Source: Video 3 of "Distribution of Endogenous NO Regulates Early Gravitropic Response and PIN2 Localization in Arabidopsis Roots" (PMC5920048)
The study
The authors alter NO in young Arabidopsis thaliana seedlings with chemicals, rotate the seedlings by 90° so the roots lie horizontally, and follow root growth and tip angle over time.

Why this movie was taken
It shows individual roots treated with cPTIO, a chemical that scavenges NO; the label printed in the frames reads 0.2 mM. Seedlings grew vertically for 3 days on agar, were treated for 60 min, then rotated. Infrared-sensitive CCD cameras viewed the vertical plates; there is no fluorescent marker. Four roots are stacked in one field, tips to the right; down in the frame is presumably the direction of gravity, but this is not marked. In the experiment, images were taken every 2 min for 8 h at 100 px/mm; the movie has only 25 frames, with no printed clock or scale bar, so its frame interval and scale are not known. Genotype is not stated for the movie (probably Col-0 wild type).

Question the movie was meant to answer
How do individual cPTIO-treated roots grow and orient their tips after being turned horizontal?

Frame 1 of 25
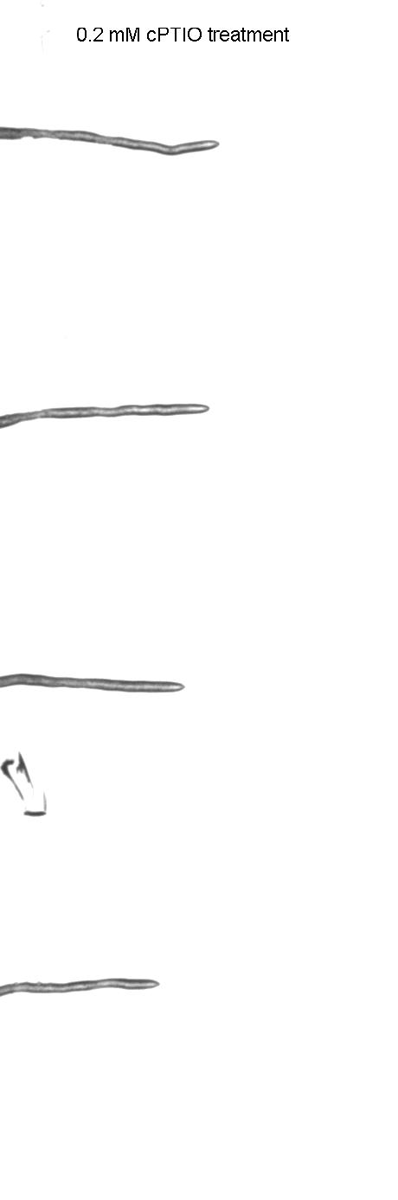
Four young Arabidopsis primary roots have been laid on their sides, and the experiment asks whether they can still grow and steer normally when cPTIO scavenges their nitric oxide. Each root ends in a smooth, tapered apex, where the cap covers the meristem. Behind it, cells leaving the meristem lengthen in the elongation zone and push the tip forward. The cell boundaries between these zones are not resolved here.

From other work, starch-filled amyloplasts in the cap's columella cells settle onto the new lower side within minutes of turning. PIN auxin carriers then direct more auxin to the lower flank, and AUX1 and PIN2 help carry it back to the elongation zone. There it slows expansion, so the faster upper side bends the root down. NO has been linked to auxin transport and signalling, so removing it could alter the timing or strength of bending, growth rate, or both.

For now the roots show no clear gravitropic curve: all four apices lie close to horizontal, as expected soon after rotation. They do not start identical, though. The uppermost root has a slight kink behind its apex, leaving the tip tilted a little upward, probably from growth before rotation, so each root is best compared with its own starting angle.

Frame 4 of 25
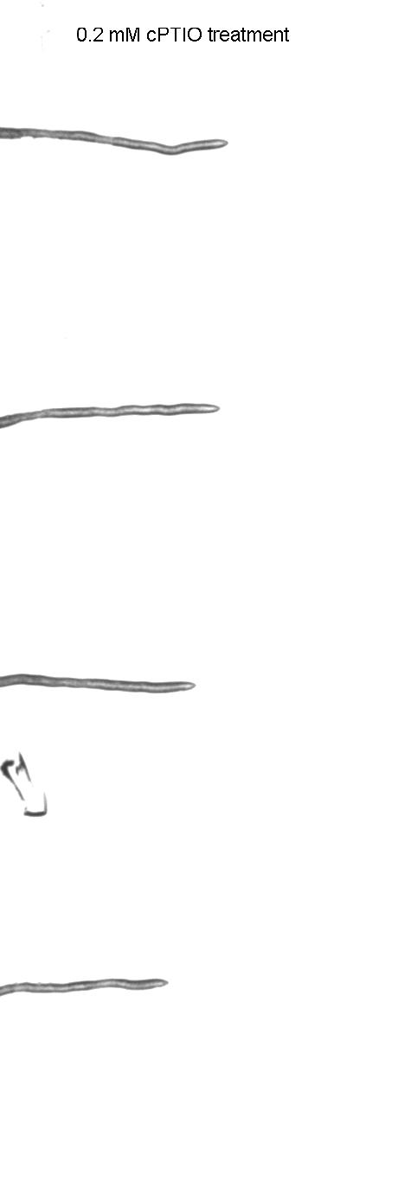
All four roots keep growing after cPTIO treatment, so this dose has not stopped cell elongation; whether it has lowered their NO is not reported here. Each apex has moved forward by about one root diameter. The older root behind it stays in place, including the kink in the uppermost root, so the new length comes from cells expanding just behind the tip.

None of the roots has started a clear downward bend, which means the upper flank is not yet visibly outgrowing the lower one. In the third root the apex now tilts about 5° upward, so its lower flank has probably elongated a little more. This could be nutation or a brief early counter-bend, and it is too small to call a response. The gravity signal may still be travelling from the cap to the elongation zone, or cPTIO may be weakening it. In the study's movie of untreated roots, only one of four has bent clearly by the same frame, so the missing curve cannot yet be called a delay.

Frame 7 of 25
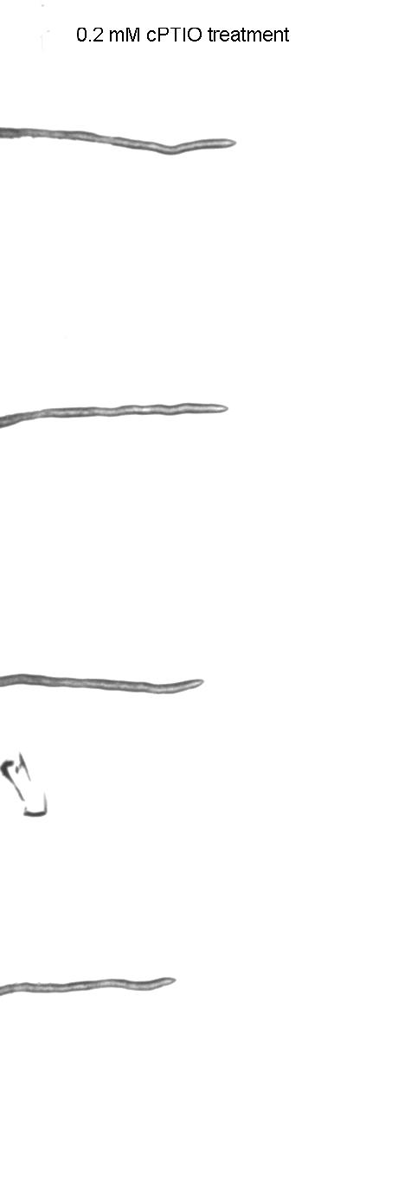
In two of the four roots, the elongation zone is now bending the apex upward, so cells on the lower flank are lengthening faster than those above. The third root's apex lifts a little more in every frame, to about 15°, and the lowest root's rises slightly less. The third root's earlier tilt was therefore the start of real bending, though its cause is still open.

Untreated roots filmed in the same layout all turn downward by this frame, so gravity almost certainly points down, and these two roots are bending against it. That is the opposite of what lateral auxin transport should produce. The curve could be nutation, an early counter-bend, or uneven elongation in roots whose auxin asymmetry is weakened or late, perhaps through NO loss. Those explanations cannot be separated without auxin reporters.

The other two roots behave differently: the uppermost tip levels off slightly, while the second stays nearly straight. All four still advance by roughly a root diameter, much as before, so the absence of downward bending does not come from arrested growth.

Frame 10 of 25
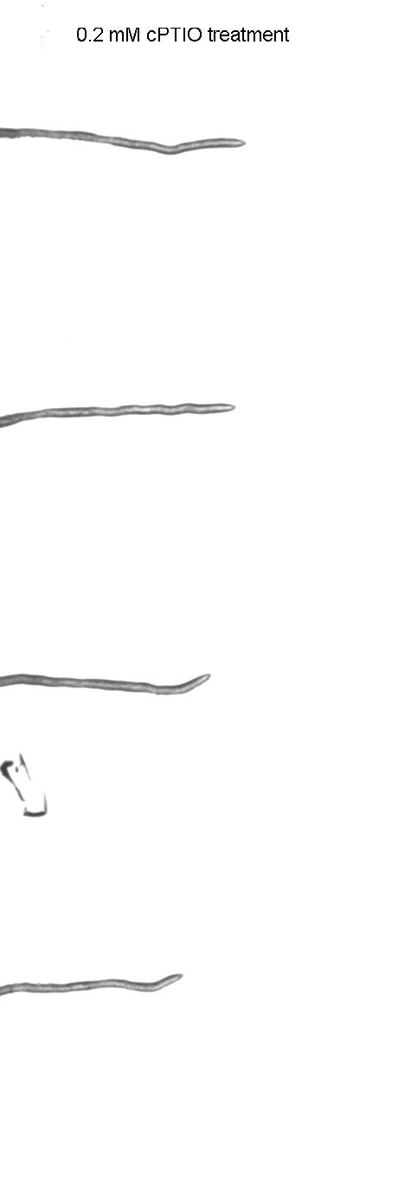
The elongation zones of the lower two roots keep bending their apices upward, with cells on the lower flank still outgrowing those above. The third root's apex steepens at every step to nearly 30° above horizontal, and the lowest root follows at about 23°. The curvature is concentrated in the growing region just behind the apex, while the mature root behind it keeps its shape.

A steady rise in the same direction makes a trivial wobble less likely, though slow nutation or waving growth remains possible. All four untreated roots have by now curved about 25° to 70° below horizontal. Any gravity-set auxin asymmetry in these two treated roots is therefore probably too weak or late, or its effect on expansion too small, to correct the tips.

The second root stays nearly straight and the uppermost apex has levelled off, without clear downward bending. With the untreated roots already well curved, the uppermost root's correction is now late. All four still advance by roughly a root diameter, so steering varies between roots far more than elongation does.

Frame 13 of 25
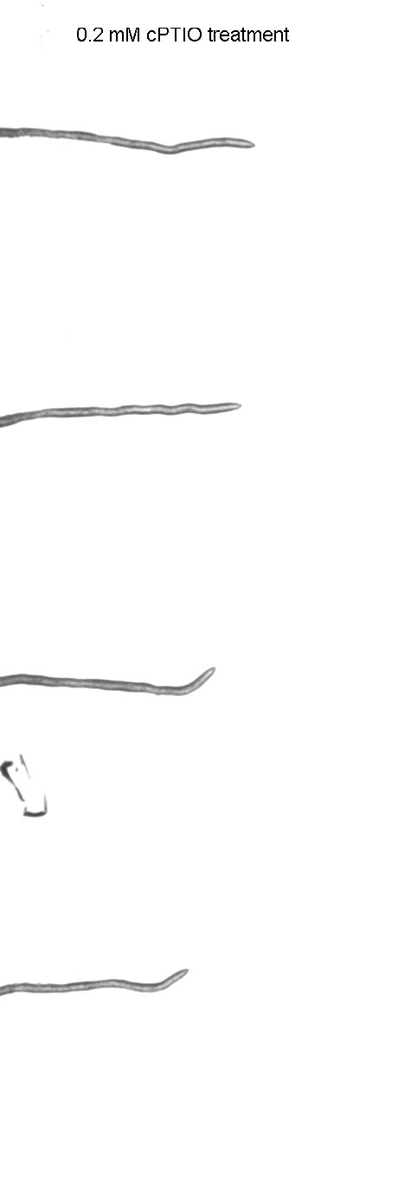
The four roots now steer in different directions, although all were turned the same way. In the third root, the lower flank of the elongation zone keeps outgrowing the upper, sharpening the bend in place and raising the apex to just over 40°. The lowest root does the same more slowly, reaching about 32°. The second root's apex now also tilts slightly upward, while the uppermost root has arched over until its tip points just below horizontal, so there the upper flank is growing faster.

One shared gravity vector should have turned them all the same way, as it does in the study's untreated roots, all of which now point at least 40° down. The divergence fits poorly coordinated flank growth, probably because cPTIO weakens the auxin asymmetry or the response to it, leaving nutation or waving more influence. The uppermost root is probably starting a late gravitropic response.

Three tips still advance by nearly a root diameter, but the second has slowed to about two-thirds of one, so its cell elongation is the first to falter, without strong bending to account for it.

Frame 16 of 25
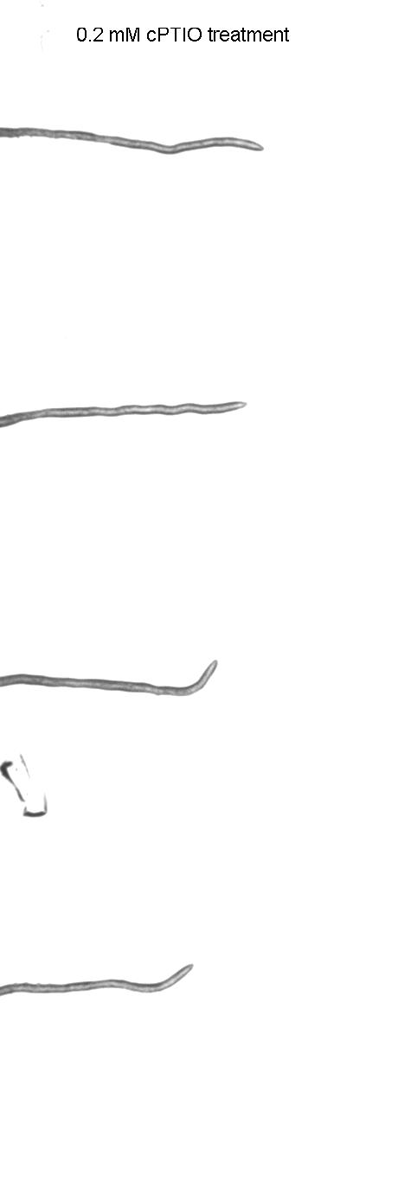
The elongation zones keep driving the tips apart, and the third root now shows a large, sustained curve. Its apex steepens at every step from just over 40° to about 55°, because cells on the lower flank still outgrow those above. The lowest root follows more slowly, at almost 40°. In the uppermost root the opposite difference persists, and its apex dips to about 17° below horizontal. The second root keeps tilting gently upward, to about 11°.

A one-way bend this large is hard to explain as nutation alone and is probably driven by a stable auxin difference across the root, though not one aligned with gravity. Only the uppermost root is correcting, late and weakly, at a stage when the untreated roots point more than 50° down.

Growth rates have begun to separate too. The uppermost root still advances by a full root diameter and the third by somewhat less, while the lowest has dropped to about two-thirds and the second to about half, so cell elongation is probably slowing unevenly among the roots.

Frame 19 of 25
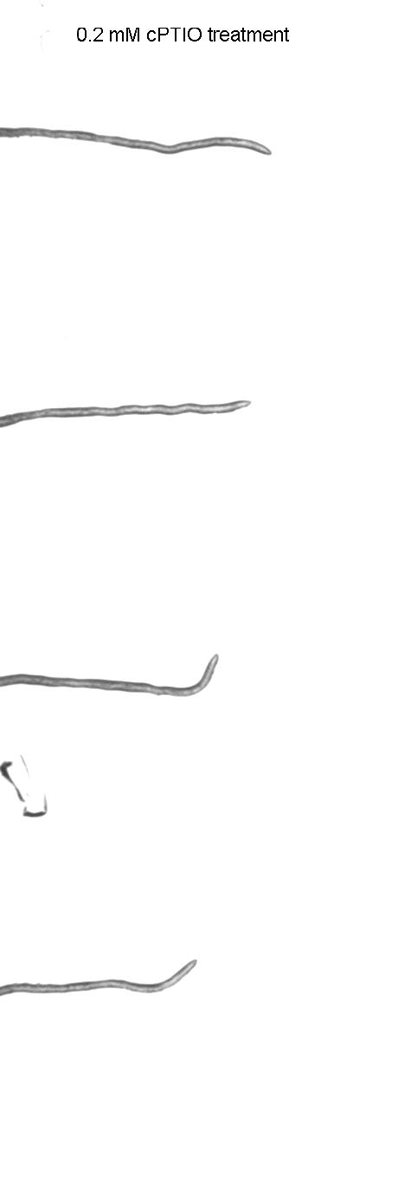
The growth rates diverge further, as the directions do. The uppermost root still advances by about a root diameter, while the lower two manage about two-thirds and the second only about half. Cell elongation has therefore probably slowed in three of the four. Bending alone cannot explain it, since the slowest root is nearly straight. Untreated roots filmed the same way keep or raise their early growth rate by this stage, so cPTIO exposure probably contributes, although seedling vigour may add to the differences among these four.

In the uppermost root, upper-flank cells keep outgrowing the lower ones, and its apex now dips to roughly 25° below horizontal. This looks increasingly like a late gravitropic correction. The third root's apex steepens more gradually, to about 65° above horizontal. The lowest root hardly turns beyond 40°: new growth extends almost straight from its older bend, so its flanks are probably now elongating nearly equally. The second root's apex is still rising slowly, to about 14°.

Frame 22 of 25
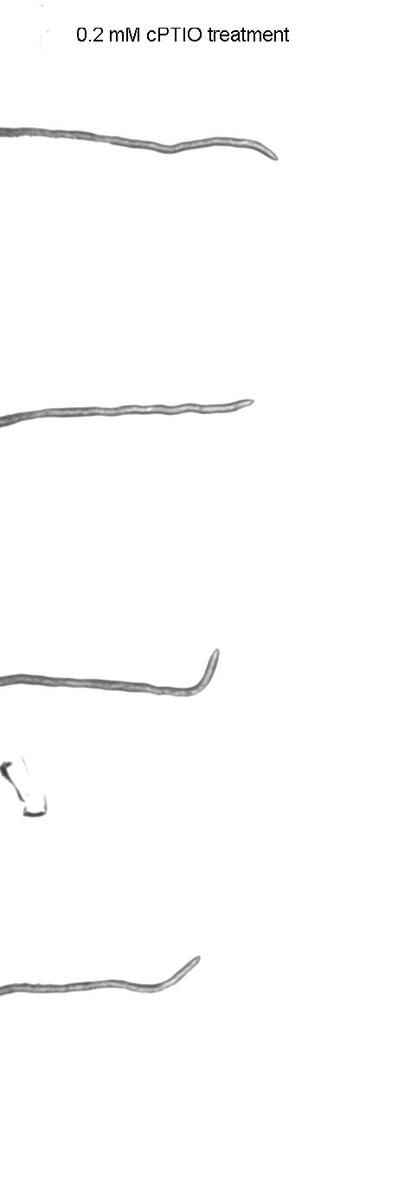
The uppermost root is now the most active steerer: its upper-flank cells still outgrow the lower ones, and its apex dips from about 25° to 35° below horizontal. The bend sharpens two to three root diameters behind the tip, while the apex beyond it stays fairly straight. That placement fits differential expansion in the elongation zone, and probably a persistent auxin difference, although no auxin is seen.

The third root turns only slightly more, to roughly 70° above horizontal, and the lowest holds near 40°, so their flank growth is becoming more even. In one model of root gravitropism, the auxin difference is lost about half-way through the turn, though later work questions this (PMC12646229). That model describes roots turning toward the vertical; these two are turning away from it and level out while still misdirected, so their plateau is not a finished gravity response.

Cell elongation continues in all four. The uppermost tip still advances most, by nearly a root diameter, and the second least, by about a third of one, with its upward tilt only slightly greater.

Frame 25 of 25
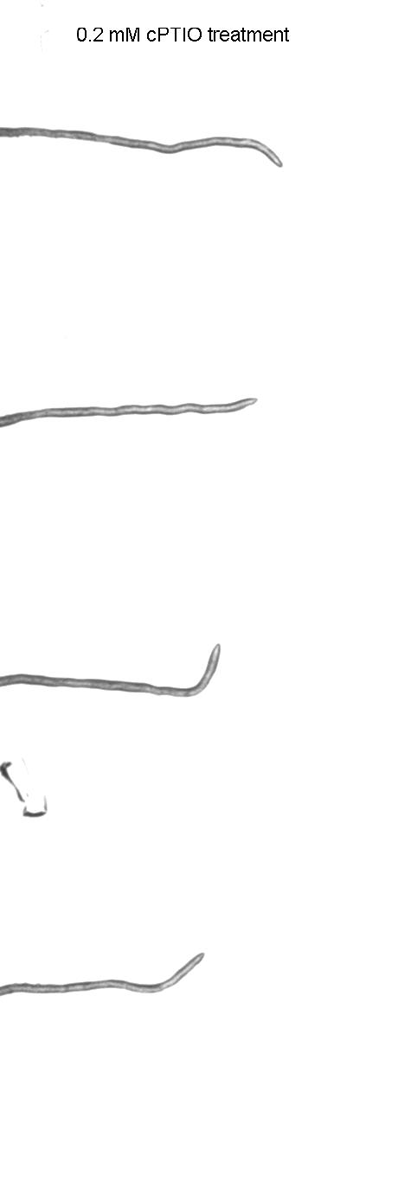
The uppermost root is still steering as the movie ends: its upper-flank cells keep outgrowing the lower ones, taking the apex from about 35° to nearly 45° below horizontal. The other three extend almost straight along their existing directions, so their flanks are probably elongating nearly evenly. The third stays near 70° above horizontal, the lowest near 40°, and the second about 17°.

These roots can therefore elongate and make strong, lasting differences between flanks under cPTIO, but they do not converge on one direction. Only the uppermost root corrects toward gravity, late and incompletely, whereas the study's four untreated roots all end about 70° to 90° down. That fits cPTIO disrupting how the gravity signal sets auxin asymmetry more than the bending machinery itself, but this is a guess: four roots without auxin or NO reporters cannot establish it.

Growth stays unequal, with the uppermost tip advancing just under a root diameter and the others about half.

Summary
A root tip grows as cells from its meristem lengthen just behind the apex, and it bends when one flank lengthens more than the other. In other work, settling amyloplasts in the cap redirect auxin to the lower flank, slowing expansion there and turning the root down (PMC7601833). Neither step is visible here, and times can only be given as frames; if the 25 frames span the 8 h recording evenly, each step is 20 min.

All four cPTIO-treated roots began near horizontal (frame 1) and kept elongating. By frame 7 the lower flank of the third root was outgrowing its upper one, with the lowest root following slightly more weakly. The third apex rose to just over 40° by frame 13 and about 70° by frame 22. The lowest root reached almost 40° by frame 16, then held. The second stayed level until about frame 10, then tilted slowly upward to about 17°. The uppermost root levelled, dipped from about frame 12 and reached nearly 45° below horizontal by frame 25. It kept nearly constant speed, while the others slowed to roughly half their early rate or less, the second first (by frame 13).

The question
Individual cPTIO-treated roots continue to grow, but orient inconsistently: two curve strongly upward, one drifts slightly upward and one curves downward late (frames 7, 13, 19 and 25). In the study's control movie, filmed in the same layout, all four untreated roots turn down by frame 7 and end about 70° to 90° below horizontal. Down is therefore almost certainly the direction of gravity, and three of the four treated roots fail to correct. This suggests impaired gravitropic steering with bending capacity preserved. The untreated roots also keep or raise their growth rate, while three treated ones slow.

The effect varies: in the study's two movies at 1.0 mM, some roots bend down about as far as the controls, while others curve upward, stay shallow or do not grow. In an independent study, 1 mM cPTIO also reduced the gravitropic bend of wild-type roots (PMC8197844). Attributing this to NO loss still needs NO measurements and more seedlings, since cPTIO breaks down within minutes in Arabidopsis material (PMC3756283).

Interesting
1. Growth loss does not track bending. The second root slows most while nearly straight; the uppermost bends strongly with little slowing. Elongation and steering may respond separately to cPTIO. The pattern is clear, its cause uncertain. Tracking cell-by-cell expansion in treated and untreated roots would test this.

2. The lowest root stops turning near 40°, whereas the third continues to about 70°, both away from gravity. A 1.0 mM-treated root also levels off near 40° upward. A misplaced auxin asymmetry may collapse at different times, or the curves may be growth along the agar that gravity fails to correct. I am confident of the plateau, but not the mechanism. An auxin reporter such as DII-VENUS or R2D2, followed through a second rotation, could distinguish these.

3. The second root carries small, repeated waves. Most were there at frame 1, but another small dip forms behind the apex between about frames 7 and 13, so waving growth probably continues under cPTIO. Oscillating flank growth or agar contact could cause it, and some untreated roots are wavy too, so a cPTIO effect is doubtful. Filming before and after treatment, on agar and with less surface contact, would help.

